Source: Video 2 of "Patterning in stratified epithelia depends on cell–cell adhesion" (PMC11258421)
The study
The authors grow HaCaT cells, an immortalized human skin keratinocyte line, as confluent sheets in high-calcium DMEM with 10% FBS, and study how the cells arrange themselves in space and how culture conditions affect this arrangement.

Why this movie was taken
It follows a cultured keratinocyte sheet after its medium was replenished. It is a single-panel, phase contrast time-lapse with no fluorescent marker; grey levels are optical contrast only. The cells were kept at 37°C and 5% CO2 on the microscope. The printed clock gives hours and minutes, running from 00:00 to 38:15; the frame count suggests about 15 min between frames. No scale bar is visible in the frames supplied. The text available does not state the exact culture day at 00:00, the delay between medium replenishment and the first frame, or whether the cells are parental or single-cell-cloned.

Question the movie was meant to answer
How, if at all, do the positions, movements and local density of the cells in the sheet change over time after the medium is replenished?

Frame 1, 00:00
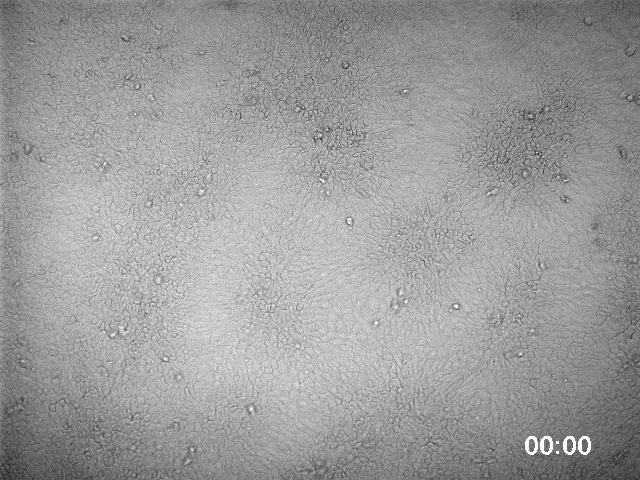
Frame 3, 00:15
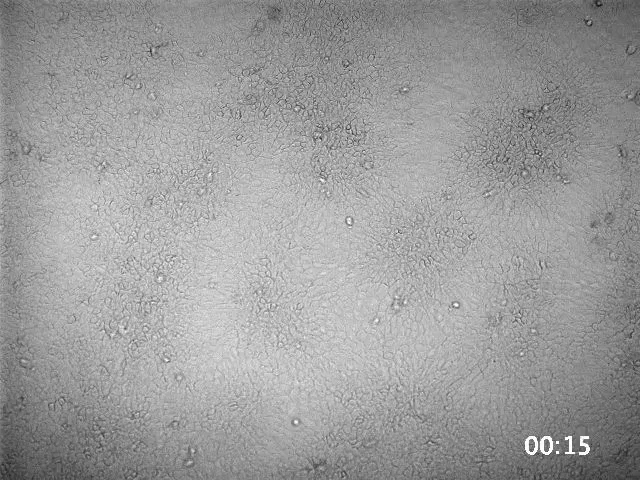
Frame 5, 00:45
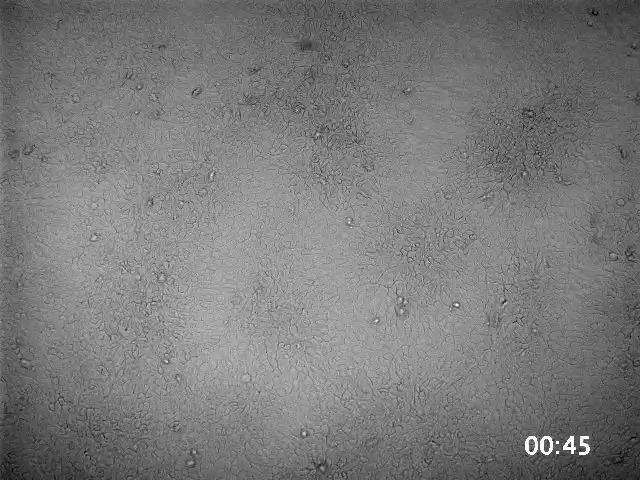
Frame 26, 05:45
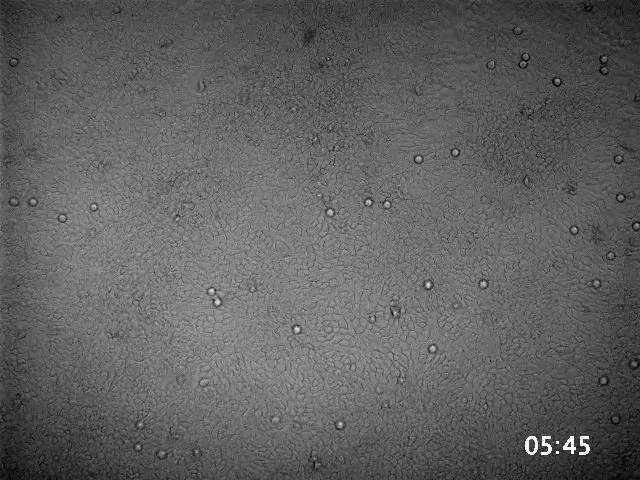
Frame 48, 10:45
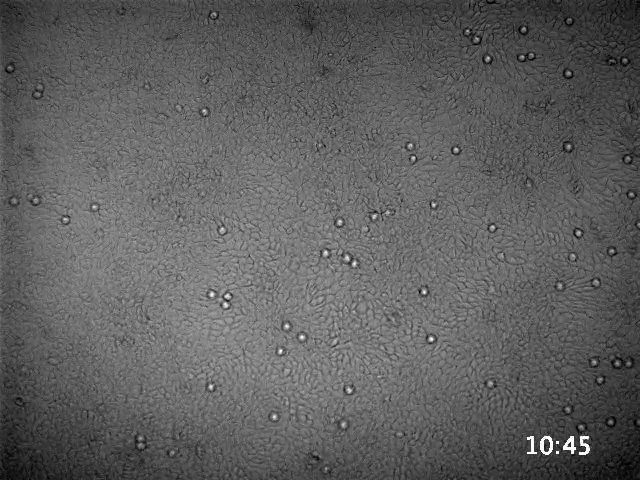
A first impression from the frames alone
Islands dissolve by spreading in place after a lag of about three hours. Seen: the pattern holds with little fading to about 03:00. Island contrast then falls to less than half by 05:45 and to a trace by 10:45, with no streams of cells leaving. The notes' texture tracking gives island expansion while the territory between islands shrinks. Inference: density is redistributed by reciprocal area change in a coupled sheet (crowded cells enlarge, stretched cells shorten) rather than by migration. The lag suggests a slower step than immediate serum signalling, although warm-up on the stage could contribute.

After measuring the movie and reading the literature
Crowded skin-cell islands relax in place, serum-dependent
When fresh serum-containing medium is given to a patterned sheet of skin cells, the crowded islands fade because island tissue expands where it sits while the thin territory between shrinks, and this starts early instead of after a three-hour wait.

What is not tested comes first: single-cell areas, nuclear density, stress and inhibitors are not available here, so what drives the relaxation is unknown, and there is one field per condition.

A starved HaCaT sheet sorts into crowded islands and stretched territory. The first reader saw the islands hold for about three hours after fresh medium, then fade in place, and inferred reciprocal area change with a lag.

The fading is real in the large upper-right island: its brightness dip is intact at 3 h, under half at 6 h and about a tenth at 10.5 h. Other islands fade on different schedules.

The motion is reciprocal. With islands chosen automatically from the first images, 8 of 8 expand and 12 of 12 territories shrink between 1 and 6 h, against 55 of 100 random patches expanding. Typical displacement by 11 h is about 16 um. Video 3 agrees at higher magnification: island core tissue reaches x1.81 by 6 h while the sparse side contracts, and the island edge moves with the tissue. Undoing the flow restores cell texture over one to two hours, so neighbours mostly travel together for that long. Cell enlargement is seen by eye, but a spectral size proxy stayed almost flat. Two small islands re-contract after 8 h.

The lag does not stand for the motion. Between 1 and 3 h, 8 of 8 main-movie islands and 7 of 8 FBS(+) islands already expand, and Video 3 expands 8-15% per hour in hours 1-3. The main movie is blurred and dimming in that period, which inflates contrast. A gradual acceleration remains possible.

Serum matters: with FBS 7 of 8 islands expand (median x1.21), without FBS 2 of 5 (median x1.00) after the same medium change, although an imposed 2% expansion is detected there. This argues against warm-up as the main cause.

The source paper reports the dissolution and serum dependence (Figs 1, 2, S4, S6) and calls it migration from high to low density. As collective outward movement, that is compatible. The nearest other paper, PMC9371707, reports serum-driven coherent HaCaT displacement with limited neighbour exchange and mass redistribution, activating at 5-8 h. What is left is a counted, early, local levelling of an existing pattern: a new case of a known kind. Nuclear tracks, cell areas and traction in the first three hours would decide the driver.

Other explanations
(1) Individual cells migrate out of islands: about 8% as main mode. For: V3 island points move 28 px by 6 h and 42 px by 11.75 h, about 30 and 45 um at about 1.07 um/px, i.e. more than one cell. Against: motion is a smooth radial strain and the edge moves with it. Not tested by nuclear tracks. Collective outward movement, the looser sense of 'migration', agrees with my result.
(2) Focus or illumination artefact: real for contrast in the first 2.5 h; under 5% for the reciprocal strain, which repeats in V4 FBS(+) and V3. First-hour strain alone is the part most open to it.
(3) Warm-up or handling: FBS(-) also had a medium change and shows no island strain, so unlikely as the main cause; one field, 5 islands, and its pattern looks different at 0 h.
(4) True 3 h delay: about 10%. Strain rate does rise in V3 (8.4, 13.6, 14.8%/h) and in the main UR island after hour 2 (4.1, 6.2, 6.7%/h), so a gradual acceleration is possible; delay between medium change and frame 1 is not stated.
(5) Cell loss or division levels density: not measured.

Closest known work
Nearest: PMC9371707 (opened): serum-restimulated quiescent HaCaT sheets flow as a collective with limited neighbour exchange and 'redistribution of mass'; traction peaks at 10-30 min and decays over >20 h; displacement activates at 5-8 h. Same: HaCaT, serum, coherent motion, density redistribution. Differs: millimetre-scale flow builds a central density peak; here islands of about 100 um are levelled, early.
PMC11258421 (source, opened): same dissolution and serum need; calls it migration; no strain or timing found.
PMC6131553 (opened by keyword): serum re-stimulation triggers long-range EGFR-dependent collective migration; no density islands in the passages read.
PMC11023523 (opened by keyword): velocity ordering within 10 h of serum, radial density gradient, later reversal; not erasure of an existing pattern.
PMC5379206 (search abstract only): HGF homogenizes tension in expanding MDCK islands; free edge.
Left as new: the counted reciprocal strain at existing islands, its early start, and its absence in the FBS(-) field.

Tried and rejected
Brightness-map correlation with time 0 as pattern persistence: dominated by fixed shading, discarded. Spectral wavelength as cell size: nearly flat, against enlargement as measured, but no positive control run. Texture ratio before 2.5 h: confounded by focus. First V3 flow script returned nothing; rerun with smaller window. Unwarping rows beyond +2 h and from 7.5 h + 2 h were not returned because windows from 8 frames on printed only in part; longer neighbour keeping is therefore untested here. V1 late as a control has only one detected island.

